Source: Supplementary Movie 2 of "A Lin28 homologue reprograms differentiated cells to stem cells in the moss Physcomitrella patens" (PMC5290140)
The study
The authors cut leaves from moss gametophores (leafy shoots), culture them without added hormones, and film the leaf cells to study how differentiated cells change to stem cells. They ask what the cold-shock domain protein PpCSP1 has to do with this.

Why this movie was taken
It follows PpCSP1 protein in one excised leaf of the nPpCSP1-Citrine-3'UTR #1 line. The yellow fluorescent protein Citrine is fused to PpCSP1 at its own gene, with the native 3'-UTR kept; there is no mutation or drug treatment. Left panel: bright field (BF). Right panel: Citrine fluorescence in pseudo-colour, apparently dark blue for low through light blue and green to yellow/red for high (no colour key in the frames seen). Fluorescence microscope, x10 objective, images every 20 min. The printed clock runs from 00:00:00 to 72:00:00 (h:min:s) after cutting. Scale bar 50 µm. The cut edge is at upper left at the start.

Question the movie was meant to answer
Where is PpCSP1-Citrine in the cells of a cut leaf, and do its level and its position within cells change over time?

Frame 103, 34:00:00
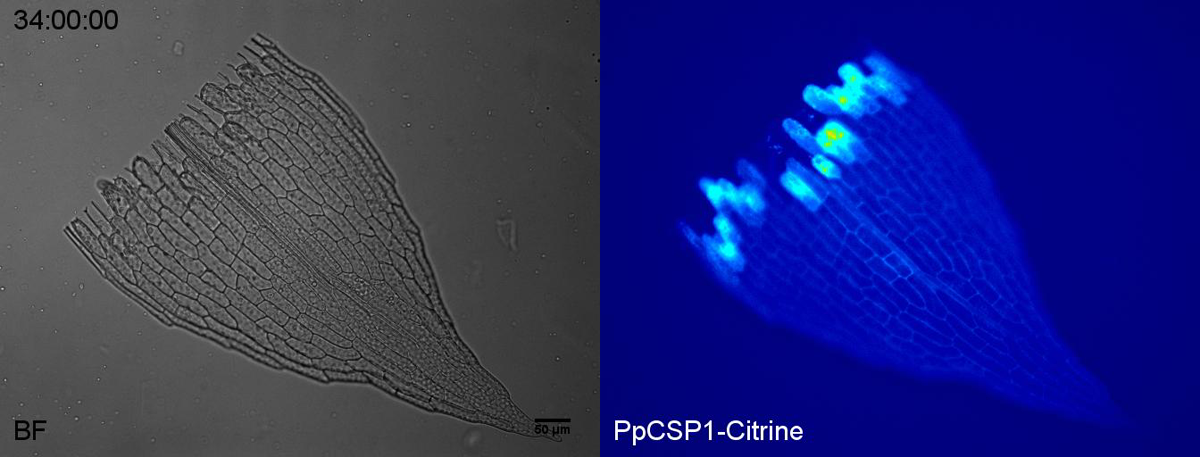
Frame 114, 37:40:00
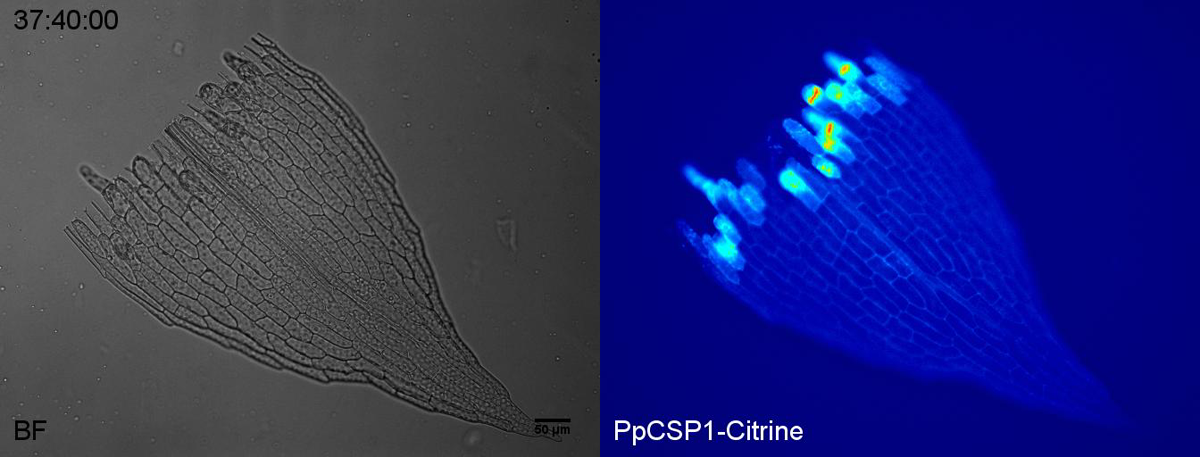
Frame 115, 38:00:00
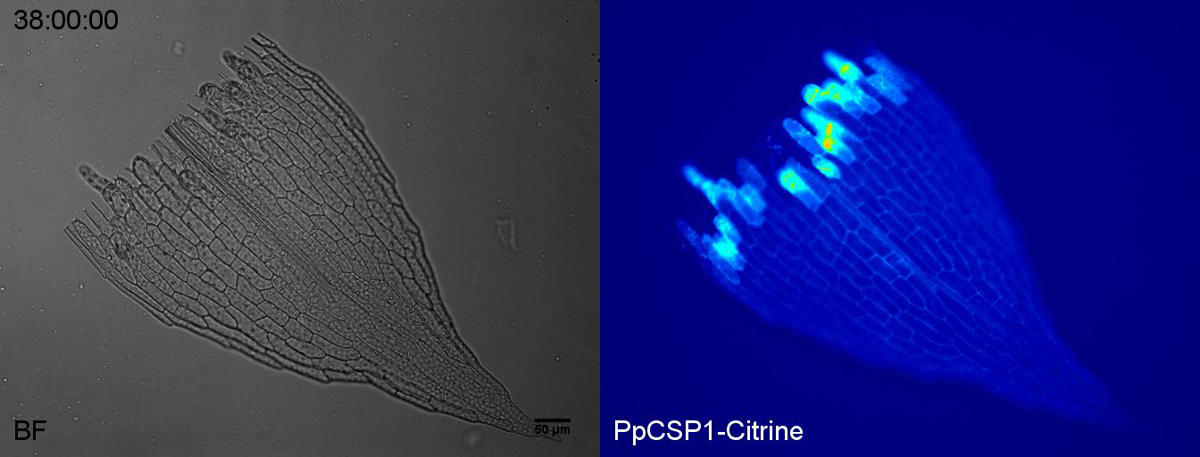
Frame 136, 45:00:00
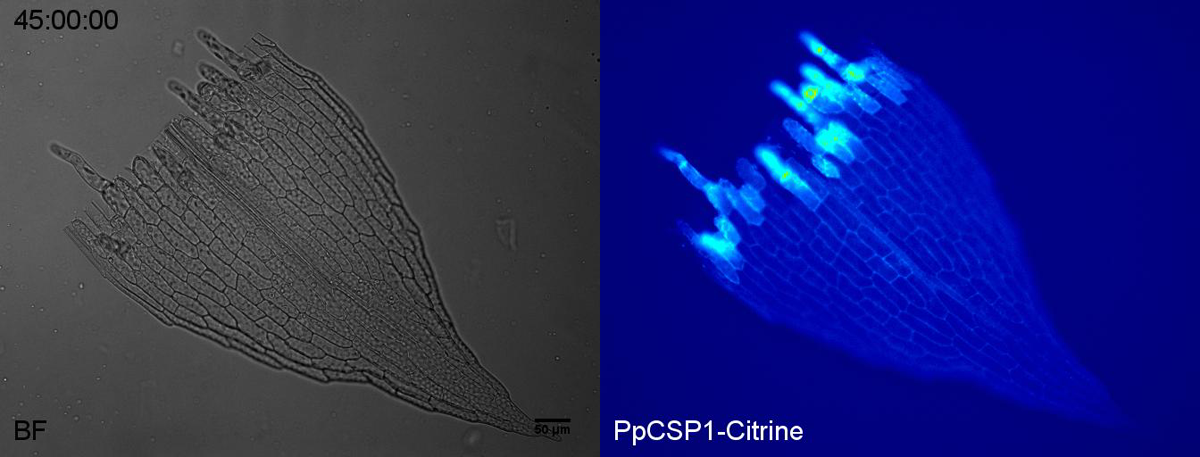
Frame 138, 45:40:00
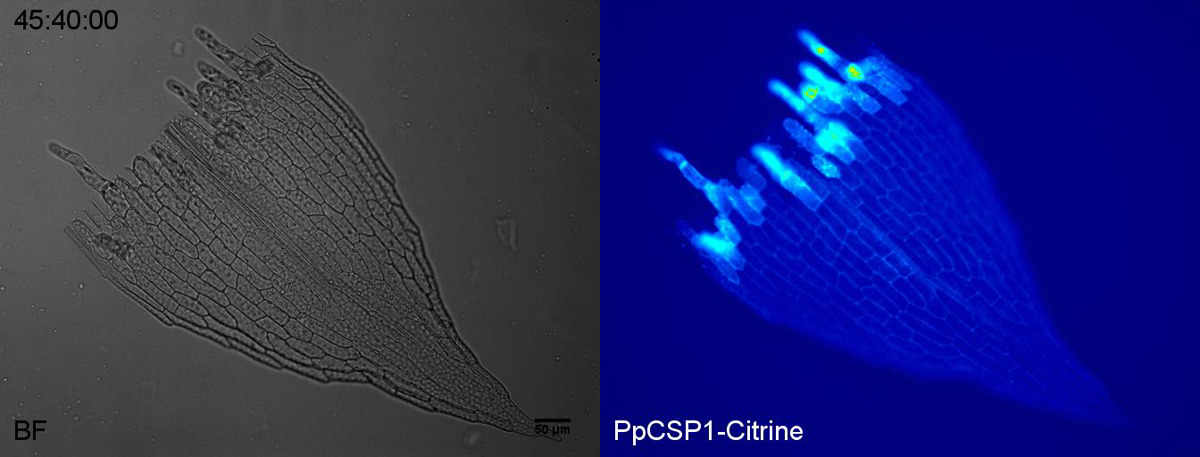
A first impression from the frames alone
Late loss of an edge cell does not visibly induce PpCSP1 in the cells behind it. Seen: the edge cell loses nearly all Citrine and leaves clear walls by 30:40. The blade area behind that gap stays as dim as the rest of the interior to 72:00, over 40 h later, whereas the original cut raised PpCSP1 in edge cells within about 4-11 h. Inference: this natural experiment argues against loss of a living neighbour being a sufficient trigger at any time. Competence may close, a cut may supply a signal that slow death does not, or reprogramming neighbours may suppress newly exposed cells.

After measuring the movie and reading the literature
Late cell death fails to wake neighbouring moss cells
In two cut moss leaves one edge cell emptied about 28–30 hours after cutting, and all three living inner cells traced beside the gaps bulged towards the empty space but showed no rise in the reprogramming protein PpCSP1 over the next 42 hours.

What is missing comes first: no intact edge cell emptied early in any movie searched, so early and late loss of a single cell cannot be compared. The only positive control is the razor cut.

When a moss leaf is cut, cells facing the cut accumulate PpCSP1 and some become stem cells. The first reader saw one such cell empty later, with dim blade behind it. I asked whether living cells border the gap and whether they stay silent.

They do. In Movie 2 the edge cell beside the midrib reached 470 units by 27:40 and fell to interior level by 30:40. Two inner cells share its proximal walls, and as it emptied those walls bulged into it, as turgid cells would. Neither gained Citrine: relative to distant blade they went from about +15 to 0 and +12 at 62-72 h (noise below 2), while the lost cell had gained 264. Edge cells had left baseline within 7-9 h of the cut. In Movie 1, a second leaf, an edge cell fell from 234 to 50 grey levels at 28.3-29.7 h; the inner cell behind bulged and slipped just below control. In all: 2 of 2 events, 3 of 3 inner cells.

Some measurements are awkward. All three inner cells had brightened slightly before the loss, more than inner cells further back. Two dropped as the neighbour emptied, which points to haze, but weak early induction is not excluded. Haze also hides changes of 10-15 units in Movie 2. With three cells, chance remains possible.

So the observation holds and the inference holds in part: late emptying was not enough here. 'Not at any time' is untested. Three causes stay open. Suppression by reprogramming neighbours has independent support (PMC5432521), but the flanking cells in Movie 1 never protruded. A closed window sits uneasily with that paper's late ablation, where 8 of 9 remaining cells protruded, though those cells had been wounded since time zero. A missing cut-type signal is untested.

The source paper does not report this. Its non-edge traces are from distant cells; the emptied Movie 1 cell appears unnumbered in Fig. 2a; the empty outline is uncommented in Supplementary Fig. 3. Fig. 4b shows that about 20% of leaves of this line do have a protruding non-edge cell, so inner silence is not absolute. What is new beyond PMC5432521 is the lack of response in previously unexposed inner cells.

Next: ablate single edge cells at 0, 12, 30 and 48 h, with and without their flanking edge cells.

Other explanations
1) Inner-cell competence closes with time, about 25%. FOR: promoter activity is early, and non-protruding edge cells decline after 24-36 h (Fig. 2e,f; Supp. Fig. 2f-j). AGAINST: ablating the protruded partner of an isolated pair at 48 h let the other protrude in 8 of 9 (PMC5432521 Fig. 3j), though those cells had been wounded since time 0; edge cell 16 in Fig. 2b and many non-edge cells of the nosT line rise late.

2) Spontaneous emptying lacks a signal that the razor gives, about 25%. FOR: slow loss of a single cell with walls intact. AGAINST: cells behind the razor cut also face walled dead remnants. Untested.

3) No living inner cell borders the gap, under 5%: shared, bulging walls.

4) Response too weak or slow to see, about 5%: noise 0.7-1.7 against gains of 160-264 in edge cells within 28 h; haze hides changes of about 10-15 units in Movie 2.

5) The inner cells were dying, about 5%: convex walls and retained background signal argue against it.

6) X and Z lost Citrine but lived, about 5%: fast loss plus neighbours pushing in argues against it.

7) Chance, since inner cells may respond to an exposed face only sometimes: with 2 events and 3 cells this remains possible; a response rate up to roughly 60% per cell would still give 0 of 3 about 1 time in 16.

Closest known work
PMC5432521 (Sato 2017; opened) is nearest. SAME: late removal of a reprogramming neighbour in a moss leaf; inhibition by reprogramming cells. DIFFERENT: cells isolated by laser and wounded from time 0, readout tip growth, and the remaining cell responded (8 of 9). NEW here: previously unexposed inner cells of a cut leaf, PpCSP1 as readout, no response (0 of 3).
PMC5290140 (source; opened): interior cells flat; late exposure not considered.
PMC6511839 (passages opened): contents of single edge cells withdrawn at 0 or 24 h; fate of cells behind not in the passages read.
PMC12316476 (passages opened): cells facing wounded cells activate STEMIN and some abort; late wounding not in the passages read.
PMC8236983 (passages opened): ablating one Arabidopsis root cell activates division in neighbours; other organism and readout.
PMC6900583: not opened. Ishikawa 2011 and 2019 and Gu 2020 were not reached; known only by citation or memory.

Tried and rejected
Jet-map inversion failed at the dark end; replaced by a monotone colour sum. Movie 1 candidate near (468,290) was a growing filament. Six top Movie 5 hits were filaments or signal shifts. Movie 4 candidate at 34-36 h left unclassified. Search for early loss: one hit in Movie 2 near (190,149), 192 to 155 over 0-6 h, is a razor-damaged remnant by the midrib draining, not an intact cell dying; cells behind it do rise by 11 h, but as part of the cut edge. This search would miss an early death of a cell no brighter than the blade haze.

